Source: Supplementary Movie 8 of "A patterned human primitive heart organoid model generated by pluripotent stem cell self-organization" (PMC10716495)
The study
The authors grow heart organoids from human pluripotent stem cells (by default the iPSC line L1), change the culture medium from day 20 to day 30 in four ways (control, MM, EMM1, EMM2/1), and compare structure, metabolism and electrical function.

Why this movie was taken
It is one of four matching live recordings (Movies 5-8), one per medium, made to look at calcium activity of individual cardiomyocytes inside the organoids. This one is a day 30 organoid in EMM2/1: days 20-26 in low-glucose (4 mM) medium with fatty acids, L-carnitine, T3 hormone, ascorbic acid and IGF-1, then the same medium without IGF-1. The cells carry Fluo-4, a membrane-permeable dye that is brighter when calcium rises. Single panel, 100X magnification. The display is false-coloured; the colour scale is not explained, but it appears to run from black/purple (dim) to yellow (bright). No clock or scale bar is printed, and the frame interval is not given.

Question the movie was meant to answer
How does the calcium signal behave over time in cells of this organoid?

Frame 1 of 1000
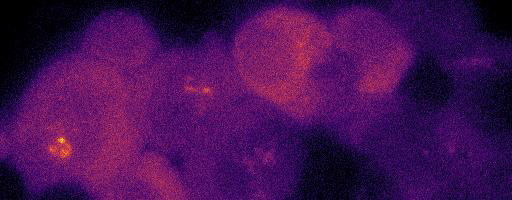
Cardiomyocytes at the surface of this organoid should cycle calcium with every beat. In heart muscle generally, an action potential opens L-type calcium channels, the entering calcium triggers ryanodine receptors to release more from the sarcoplasmic reticulum, and myofilaments contract. SERCA and the sodium-calcium exchanger then clear the calcium so the cell relaxes. Gap junctions pass the action potential between neighbours, so coupled cells should brighten together. EMM2/1 supplies fatty acids, carnitine and T3, pushing cells toward oxidative metabolism; T3 is known to raise SERCA expression in cardiomyocytes. The recording asks whether these cells produce regular, rapidly cleared transients.

For now the cells are probably at or near resting calcium: Fluo-4 is dim to moderate and diffuse through the large, rounded cell bodies along the tissue edge, with no cell flashing or wavefront visible. One frame cannot confirm diastole. Two adjoining rounded cells are brighter than their neighbours, which could mean higher resting calcium, but Fluo-4 is not ratiometric, so dye loading, cell thickness or focus would explain it equally well. The small intense clusters inside some cells are probably dye trapped in lysosomes or autofluorescent granules; if so, they should stay bright regardless of the beat.

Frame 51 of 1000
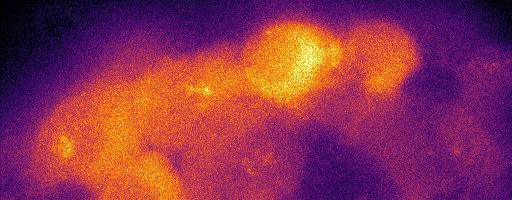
The cardiomyocytes fire one shared calcium transient and the tissue contracts in response. Fluo-4 stays low through about frame 19, supporting the earlier reading of rest, then rises in all visible cells by frame 23 while the tissue edge is still in place. The edge starts to pull in near frame 25 and is almost fully drawn in by frame 34. Calcium leading movement by a few frames is the order expected of excitation-contraction coupling, and the near-simultaneous rise suggests the cells are electrically coupled, although a fast wave could be missed at this sampling.

Most of the Fluo-4 rise is over within about six frames. The slower climb that follows, to a maximum near frame 41, runs alongside shortening, so thickening and crowding of the cells may add to it. The large rounded cell is brightest then, when its left-hand neighbours are no longer gaining, but contraction also shifts focus, so its amplitude and timing are uncertain. By frame 51 calcium is falling and the edge has moved well back: the rise is faster than the decay, as SERCA and sodium-calcium exchange probably remove calcium and let the myofilaments relax.

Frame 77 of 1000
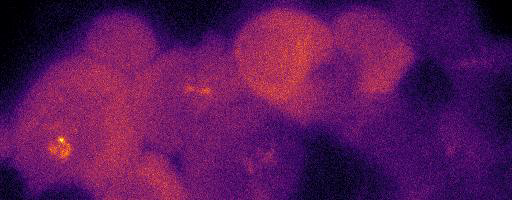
The cardiomyocytes clear most of their calcium and relax toward diastole. Fluo-4 falls steeply in all visible cells between frames 51 and 60, then progressively more slowly to frame 77, where it is still somewhat above its starting level; no new transient occurs. SERCA probably drives most of the fast phase by refilling the sarcoplasmic reticulum, with sodium-calcium exchange extruding the rest. The slow tail could be residual removal, but calcium unbinding from buffers and from high-affinity Fluo-4 would also stretch it.

The tissue edge re-extends mostly by frame 57, and the rounded cell on the left rim comes back into clear view. Movement is thus nearly over while the signal is still settling, as expected once calcium drops too low to keep the myofilaments engaged.

The large rounded cell stays brighter than its neighbours through the decay, but it was also brighter at rest, so slower clearance remains unproven. Its round interior, duller than the rest of the cell before the beat, is now nearly as bright as the margin. That could be a nucleus, where calcium generally clears more slowly than in the cytosol. The left cell's granules stay intense as its cytosol dims, supporting trapped dye or autofluorescence.

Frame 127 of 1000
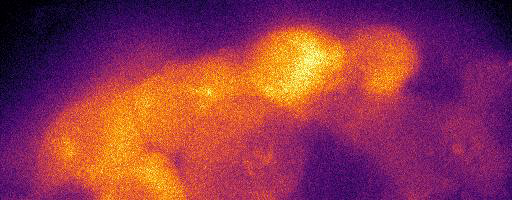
The cardiomyocytes fire a second shared beat, so the first transient was not a one-off. Fluo-4 keeps creeping down until about frame 94, meaning the slow tail fills most of diastole. Calcium then rises in all visible cells by frame 102 with outlines still almost at rest, and by frame 110 the edge has pulled inward. The two upstrokes are roughly 76 frames apart, though one interval cannot establish regularity. No gradual climb precedes this one, so these cells are probably triggered by current from coupled neighbours, although a small pacemaker ramp could escape Fluo-4.

Most cells peak near frame 119, with the large rounded cell brightest, and both calcium and shortening are starting to reverse by frame 127. Its right-hand neighbour is still brightening then, which could mean a delayed peak. However, contraction pushes cells out of focus, blurring the granules and hiding the left rim cell, so changing focus or thickness could also explain that lag.

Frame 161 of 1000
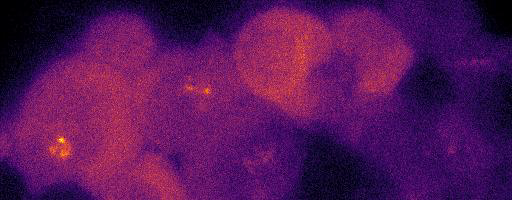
The cardiomyocytes relax from the second beat much as they did from the first, so the clearance machinery has reset and worked again. Fluo-4 drops steeply in all visible cells between frames 127 and 138, then more slowly to frame 161. Measured from each upstroke, this matches the first decay: a fast phase, probably led by SERCA, then a slow tail. The tissue edge is mostly re-extended by frame 138, again ahead of the tail.

No cell shows a local flash or secondary rise during the decline, so there is no visible sign of spontaneous sarcoplasmic reticulum release, though small sparks would be missed here.

The right-hand neighbour dims with the others by frame 133, so any delay in its peak was brief. The large rounded cell keeps a brighter strip along its right side even as calcium falls. The strip borders the cell's smooth, round interior, so it is probably cytoplasm packed beside a large nucleus, though overlap with another cell could add to it. If the rhythm holds, the next upstroke should come near frame 178.

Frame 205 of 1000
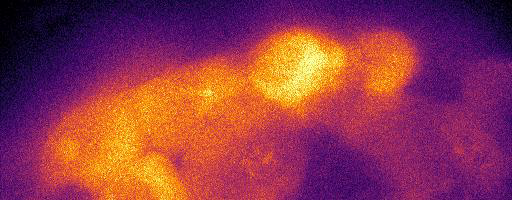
The cardiomyocytes fire a third shared beat close to when the rhythm predicted, evidence of regular pacing. Fluo-4 drifts slightly down to frame 176, then is high in all visible cells by frame 183. The two upstroke intervals agree within sampling, at roughly 75-80 frames each, though three beats are still few. Diastole again shows no visible ramp, so the pacemaker is probably elsewhere in the tissue.

Shortening has just begun at frame 183 and is strong by frame 190. Calcium keeps climbing to about frame 198 in both the large rounded cell and the left-hand group, and by frame 205 their signal is falling as the edge starts back. That shared peak weakens the idea that the large cell lags.

Its right-hand neighbour again brightens late, but it first dims and looks smaller during shortening, then recovers as the tissue re-extends. Contraction probably moves it out of focus and back, a better explanation than delayed calcium release.

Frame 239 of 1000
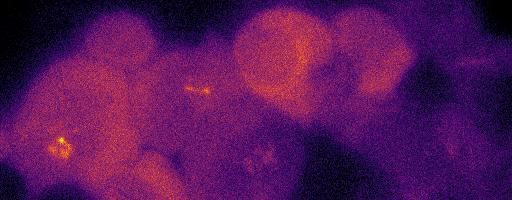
The cardiomyocytes clear the third calcium load and relax, on about the same schedule after the upstroke as in the first two beats. Fluo-4 falls steeply in all visible cells between frames 205 and 216, more slowly to about frame 222, then creeps down to frame 239. Three similar decays suggest that calcium removal, probably led by SERCA, keeps pace with release at this rate. No cell flares again on its own.

The tissue springs back mostly by frame 216, while cytosolic calcium is still settling. Elastic recoil of titin and the surrounding matrix probably helps, since the cells resume their rounded outlines as crossbridges detach. The left cell's granules sharpen by frame 211 as its cytosol dims, so refocusing rather than calcium explains their return.

The right-hand neighbour now dims along with the others, further weakening the idea of delayed release there. If pacing holds, the next upstroke should come around frame 255.

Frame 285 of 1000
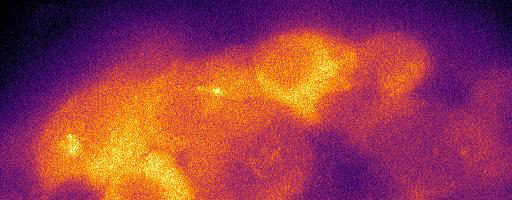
The cardiomyocytes stay in diastole past the predicted beat, then fire a fourth shared transient, so the pacing is less regular than I concluded after three beats. Fluo-4 is still creeping down at frame 254 and remains low through frame 277, with the tissue edge still. By frame 285 calcium is high in all visible cells and the edge has already pulled far inward, so the upstroke probably began soon after frame 277. That interval is roughly 100 frames, longer than the earlier 75-80 even allowing for sampling, assuming no frames were dropped.

A blocked beat should roughly double the interval, so the pacemaker cells more likely reached threshold late, perhaps through slower diastolic depolarization. No cell flashes locally during the pause, so the store calcium shows no visible spontaneous release. The longer rest also gives ryanodine receptors and the sarcoplasmic reticulum more time to recover, which could enlarge this transient, but its peak is not yet established.

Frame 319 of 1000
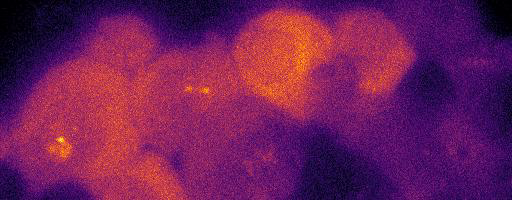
The cardiomyocytes complete the delayed beat with the usual sequence, so the longer pause altered when they fired more clearly than how they handled calcium. Fluo-4 and shortening both reach their maximum near frame 296 in the large rounded cell and the left-hand group, roughly as long after the upstroke as before, supporting shared activation. Calcium starts down by frame 302 and falls steeply by 308, then more gradually to 319. SERCA is probably still refilling the sarcoplasmic reticulum at this point.

The longer rest does not visibly raise the peak: dimmer cells, well below the display limit, reach about the same level as in the second and third beats. A small gain in the large cell cannot be excluded, because it reaches the top of the display range and shortening may thicken it.

The tissue edge recoils mostly between frames 302 and 313, and the left rim cell reappears as its myofilaments disengage. The right-hand neighbour again dims and shrinks from view as the others peak, then regains its outline with relaxation, supporting defocus over delayed calcium release. No cell flares separately during the decay.

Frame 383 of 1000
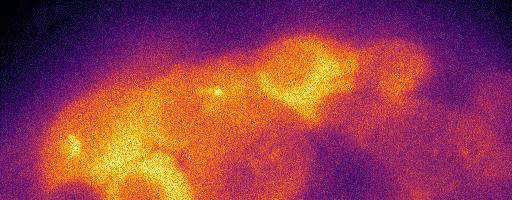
The cardiomyocytes rest through another long diastole, then fire a fifth shared beat, so the organoid now looks to be pacing more slowly rather than having had one late beat. Fluo-4 falls gradually to about frame 340, barely changes from 351 to 372, and is high in all visible cells by 383. The upstroke thus comes roughly 90-105 frames after the last, against 75-80 earlier. A lower pacemaker rate is the likely cause, perhaps from illumination, dye or temperature, but none can be tested here, and two long intervals may be only normal variability.

The extra rest lets calcium settle to a near-stable floor, probably where SERCA and sodium-calcium exchange balance leak and entry. No cell flares during the pause.

By frame 383 the myofilaments have shortened strongly, pulling in the tissue edge and hiding the left rim cell. The right-hand neighbour is already brighter than at rest despite its shrinking outline, supporting shared activation over delayed release.

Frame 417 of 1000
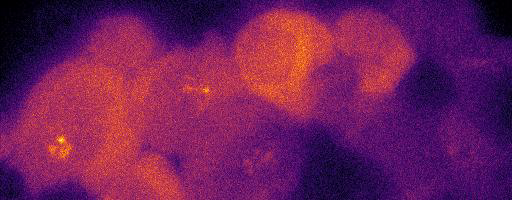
The cardiomyocytes complete the fifth beat on much the same schedule as the earlier ones, so the slower pace lengthens the rest between beats without clearly changing the transient. Fluo-4 peaks near frame 394 in both the large rounded cell and the left-hand group, as shortening reaches its maximum. Calcium is falling by frame 400, drops steeply to 411, then slows toward 417, probably as SERCA refills the sarcoplasmic reticulum. Cooling should slow both pumping and pacing, so this unchanged decay weakens, but at this sampling does not exclude, the temperature explanation I raised. A change in the pacemaker cells fits better.

As crossbridges detach, the tissue edge recoils mostly by frame 411 and the left rim cell reappears. At peak shortening the left cell's granules vanish while a ring of granules in a cell at the far right sharpens. Contraction therefore probably carries different cells through the focal plane, which also explains the right-hand neighbour's late brightening at frame 400.

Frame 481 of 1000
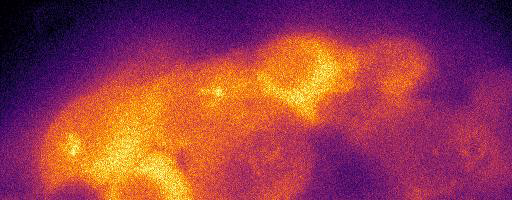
The cardiomyocytes rest through a third long diastole and then fire a sixth shared beat, so the slower pacing now looks sustained. The upstroke falls near frame 474, about 98 frames after the last. Three similar long intervals following two of 75-80 weaken my suggestion of normal variability. A shift to a lower pacemaker rate fits better, though its cause remains unknown.

During the pause, Fluo-4 declines gradually to about frame 449, then changes little to 470. Calcium removal is probably nearly balanced by leak and entry again, without any cell flaring. The resting level is slightly higher than before the fourth beat despite an equally long rest.

By frame 481 calcium is high in all visible cells and the myofilaments have drawn the edge far inward. The large rounded cell's interior is dimmer than its margin, and the contrast is stronger than at rest. The interior is smooth and round like a nucleus, and calcium generally reaches the nucleus after the cytosol, so a nuclear lag is the likelier reading; thickness could account for the weaker contrast at rest. The far-right granule ring sharpens again, supporting movement through focus.

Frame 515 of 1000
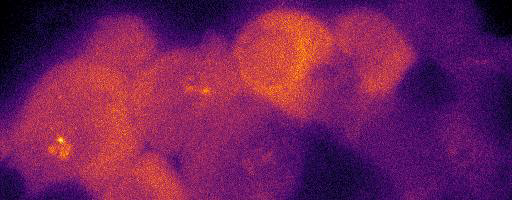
The cardiomyocytes carry the sixth beat through peak and relaxation on the familiar schedule, so release and the fast phase of clearance still work at the slower pace. Fluo-4 and shortening both reach their maximum near frame 492 in the large rounded cell and the left-hand group. Calcium begins falling by frame 498, drops steeply to about 509, then slows toward 515, probably as SERCA refills the sarcoplasmic reticulum. No cell flares separately. The tissue recoils mostly between frames 498 and 509, with calcium still above rest, and the left rim cell becomes distinct again by 515.

The large cell's dim interior fills in by frame 492, and after recoil it is brighter relative to the cytoplasm beside it than it was before the beat. Brightening less at the upstroke and holding on during decay is what a nucleus does: in neonatal mouse cardiomyocytes, nuclear calcium peaks later and declines more slowly than cytosolic calcium (PMC4405540). Display saturation and movement blur the peak itself, but the decay comparison is made once the cell is nearly back in place. The right-hand strip can remain brightest in absolute terms, because cytoplasm probably starts brighter.

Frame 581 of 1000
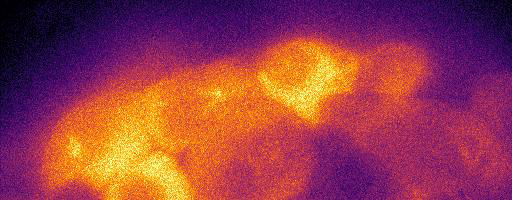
The cardiomyocytes rest through a fourth long diastole and fire a seventh shared beat, so the slower rhythm is now steady as well as sustained. The upstroke falls near frame 574, again about 100 frames after the last. A pacemaker settled at a lower rate explains this better than intermittent block, though what shifted it remains unknown.

Fluo-4 falls gradually to about frame 548, then changes little to 570, so calcium nearly settles before the next beat. That resting level has crept up, however: it is higher than before the fifth and sixth beats although the rests were about equal. Cytosolic calcium at rest may be rising, or the dye or tissue depth may be changing. The tissue edge stays still and no cell flares, leaving no visible sign of spontaneous store release or a local pacemaker ramp.

By frame 581 calcium is high in all visible cells and the myofilaments have shortened strongly, so release probably began soon after 570. The large rounded cell again has a dim interior and bright margin. A weaker version is visible at rest, but the contrast deepens at the upstroke, favouring a nucleus filling later than the cytosol.

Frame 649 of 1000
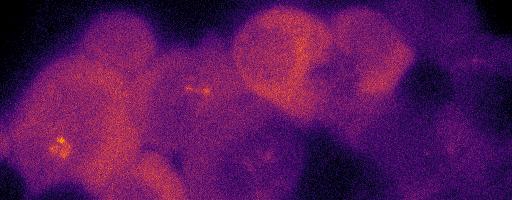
The cardiomyocytes finish the seventh beat and settle back into diastole, so the slower rhythm still carries a full release-and-clearance cycle. Fluo-4 and shortening are greatest near frame 592. Calcium falls steeply in all visible cells through 604 to about 615, probably led by SERCA pumping into the sarcoplasmic reticulum, then declines only gradually to 649, when it is a little higher than at the same delay after the fifth and sixth upstrokes. The upward creep of resting Fluo-4 thus continues.

The tissue edge is mostly re-extended by frame 604 while cytosolic Fluo-4 is still well above rest, so recoil again runs ahead of full clearance. The left rim cell is distinct by 615. The granules in the left-hand cells blur out at peak shortening and sharpen again by 604, supporting movement through focus.

No cell flares on its own, giving no visible sign of spontaneous store release. At 649, about 75 frames after the upstroke, the cells remain at rest. That alone cannot separate the early and later paces; if the slower one holds, the next beat should start around frames 670-680.

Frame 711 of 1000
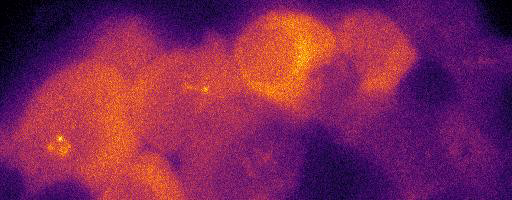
The cardiomyocytes fire an eighth shared beat when the slower rhythm predicted, with the upstroke near frame 675. That is about 101 frames after the seventh and the fifth long interval in a row. A new pacemaker rate fits the timing well, although the cause of the shift remains unknown. The resting level before the beat is again slightly higher than before the seventh, so a slow effect of light, dye or calcium loading cannot be dismissed.

Before the beat there is no visible ramp or local flare. Calcium and shortening then peak near frame 690. By 701 the edge has already given back over a third of its excursion, while Fluo-4 has lost under a fifth of its rise, and by 711 the edge has mostly recoiled with Fluo-4 still well above rest. Movement therefore reverses ahead of the dye signal, probably because shortening responds steeply to calcium and elastic recoil helps, while dye and buffers release calcium slowly. SERCA is probably still refilling the store. The right-hand neighbour again dims at peak shortening and recovers with recoil, as defocus predicts.

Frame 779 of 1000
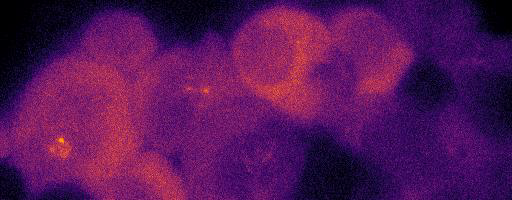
The cardiomyocytes clear most of the eighth calcium load and return to diastole, still resting at frame 779. Fluo-4 falls steeply in all visible cells between frames 711 and 734, slows to about 756, then changes little. Calcium removal, probably led by SERCA with sodium-calcium exchange, again nearly balances leak and entry before the next beat, but at a slightly higher resting level than before the eighth. The edge is almost fully re-extended by 734, with the left rim cell rounded and distinct.

The last four long intervals together average about 99 frames, and about 104 have now passed since the upstroke. The ninth beat is therefore due or slightly late, which is not yet enough to call further slowing. With no ramp or local flare, these cells are probably still waiting for a trigger from elsewhere in the tissue.

The large cell's interior is nearly as bright as its cytoplasm just after recoil, then becomes dimmer relative to it through diastole. A fixed difference in thickness would keep the ratio constant, so slower nuclear clearance fits better, with the remaining contrast at rest set by how dye and calcium are distributed.

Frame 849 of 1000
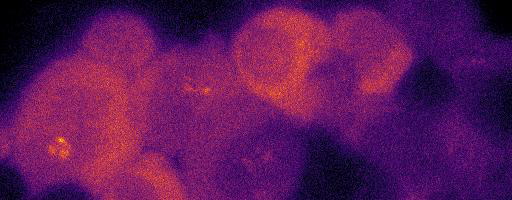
The cardiomyocytes fire a ninth shared beat just after frame 779, so the beat I called due or slightly late was at most modestly delayed. The upstroke near 780 makes the sixth long interval about 106 frames, the longest so far. By 791 Fluo-4 is high in all visible cells and the edge has already pulled far inward. A slower pacemaker still fits; the long intervals have lengthened a little, beat by beat, since the fifth, so slight further slowing is possible but unproven.

Calcium and shortening are greatest near 800. By 814 calcium has dropped steeply and most recoil is done; the edge settles by 826 while Fluo-4 is still falling. SERCA probably leads the fast phase. At 849 the signal remains above the pre-beat floor, as expected of an unfinished slow tail, and no cell flares on its own.

The left cell's granules return to the same place and much the same arrangement. They have dimmed over the recording while the cytosol around them has brightened at rest, so bleaching of trapped dye or autofluorescence is likely there, and brighter illumination cannot explain the rising cytosolic signal.

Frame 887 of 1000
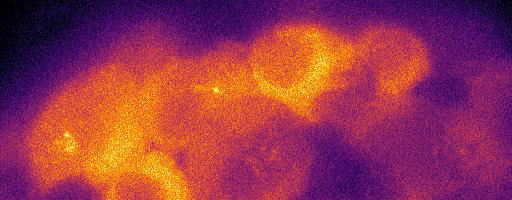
The cardiomyocytes fire a tenth shared beat on the slower schedule. Fluo-4 is at its resting level at frame 881, is already rising at 883, and by 887 is high in all visible cells, with the edge pulled well inward. Release therefore probably began just after 881, about 102 frames after the ninth upstroke. That is shorter than the previous interval but still at the long end of the slow series, so slight further lengthening remains open. Calcium release and the start of shortening both fit within about six frames, as expected of fast calcium-induced release in coupled cells.

Before this, the slow tail fades from 849 to about 868-874 with no ramp or local flare. The resting level is again a little higher than before the ninth beat. At 887 the haze beyond the tissue edge also brightens, probably out-of-focus or scattered light that may include cells at other depths firing too.

The right-hand neighbour brightens with the others while its outline is still clear, the best evidence so far that it does not release calcium late. The left cell's granules travel inward with the cell as its myofilaments shorten.

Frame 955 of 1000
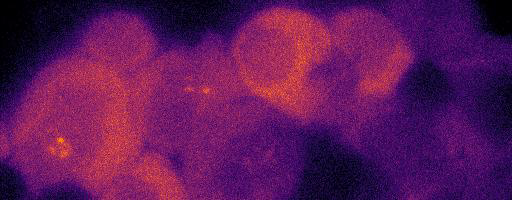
The cardiomyocytes complete the tenth beat and relax, but calcium handling is not quite what it was at the start: Fluo-4 settles higher after each beat while its peak drifts slightly down, so the visible transient has shrunk. Fluo-4 and shortening are greatest near frame 900. By 910 the edge has given back more than half its excursion while calcium is still high, and by 921 recoil is almost complete with Fluo-4 still falling, so movement again reverses first. Fluo-4 keeps creeping down to 955. SERCA probably drives the fast phase, with residual removal and buffer unbinding stretching the tail. A higher resting level could mean that removal no longer fully offsets entry and leak, but changes in the dye or tissue depth are not excluded. No cell flares separately.

The right-hand neighbour again dims and loses its outline at peak shortening, then is bright once it returns at 910, so its calcium was probably high while it was out of focus.

The left cell's granules reappear in the same place. Its round interior is nearly as bright as its rim just after recoil and becomes dimmer than the rim late in the decay, as expected if nuclear calcium lags and then catches up with the cytosol's fall. At the slower pace, the next upstroke should come around 980-990.

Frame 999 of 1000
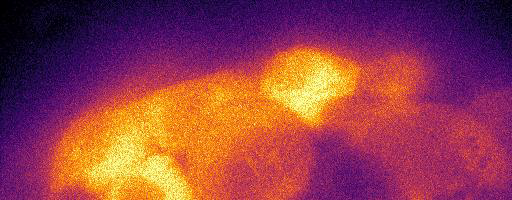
The cardiomyocytes fire an eleventh shared beat, and the recording ends with calcium and shortening at their greatest so far in this beat, so its decay is not seen. Fluo-4 stays near its resting level through frame 984 with the edge still and no ramp or local flare; that level is the highest of any diastole in the recording. By 992 Fluo-4 is high in all visible cells and the myofilaments are already pulling the edge inward; by 999 shortening has gone further. The right-hand neighbour brightens with the others at 992, then dims and shrinks from view during shortening, again favouring shared release followed by defocus.

The last three intervals average about 104 frames, against 99 for the four before, so a slight additional slowing of the pacemaker is possible.

Across the movie, these cells release and clear calcium together on every beat. A slower pace mainly extends rest, yet resting Fluo-4 climbs beat by beat instead of falling further, narrowing the transient. Without a frame interval, neither rate nor clearance speed can be given in seconds, and T3's contribution cannot be judged from this movie alone.

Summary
The cardiomyocytes run a repeating cycle in which calcium rises, the tissue contracts, calcium is cleared and the cells rest. All visible cells take part in eleven beats, with upstrokes near frames 23, 99, 179, 279, 376, 474, 574, 675, 780, 882 and 988. In the first beat Fluo-4 is clearly raised by frame 23, a few frames before the tissue edge moves, as expected when calcium release drives the myofilaments. Most of the rise takes about six frames; signal and shortening are greatest about 18 frames after each upstroke. Calcium then falls steeply, probably led by SERCA, and a slow tail follows, while the edge recoils first. After intervals of 76 and 80 frames the pace slows to about 100 from the fourth beat and drifts to about 104 by the end. Fluo-4 at rest creeps upward while peaks drift slightly down, so the visible transient shrinks by about a fifth between the second and tenth beats. No local flare or diastolic ramp is visible, so coupled cells elsewhere probably trigger these. The recording ends during the eleventh beat.

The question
The movie answers this partly. It clearly shows discrete, repeated transients shared by all visible cells, each with a fast rise, a slower fall and a nearly flat rest (kymograph; frames 18-77 for one beat, 417 and 711 for decay). Rhythm is steady within each pace, but slows after the third beat (frames 183-285). Shared timing, within about two frames, suggests electrical coupling, although a fast wave could be missed. Amplitudes are uncertain because contraction moves cells through focus (frames 205, 999), Fluo-4 is not ratiometric and the brightest cell reaches the display limit. Without a frame interval, rate and clearance speed have no units. In the matching recordings, beats come every 68-72 frames (control), 60-66 (MM) and mostly 50-56 (EMM1), so this organoid is slowest if frame intervals match; with one organoid per medium, that does not show an effect of EMM2/1.

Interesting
1. The beat interval lengthens abruptly from about 80 to 100 frames between the third and fourth beats, a sustained shift not seen in the three matching recordings. The pacemaker may have shifted rate or site, or responded to light, dye or temperature. I am confident of the change, assuming no dropped frames, but not of its cause. Longer, wide-field voltage recordings at controlled temperature and varied light dose would test this.

2. Resting Fluo-4 climbs from beat to beat in the cytosol despite the longer rests, while granules fade and the empty background stays dark, so a display shift or brighter light is unlikely. Resting calcium may be rising as removal fails to offset entry, or dye and focus may be changing; Fluo-4 itself can impair cardiomyocyte contraction (PMC10659987). The matching recordings show little or no such rise. Ratiometric imaging at low dye and light dose would decide.

3. The large rounded cell's round interior brightens less than its cytoplasm at each upstroke and fades more slowly after recoil; similar slow round domains appear in several neighbours. These are probably nuclei, whose calcium follows the cytosol with a lag in mouse cardiomyocytes (PMC4405540). Focus changes blur the peak. A nuclear stain and confocal line scans with contraction blocked would test this, and would also show whether recoil ahead of the dye signal reflects elastic recoil or dye buffering.

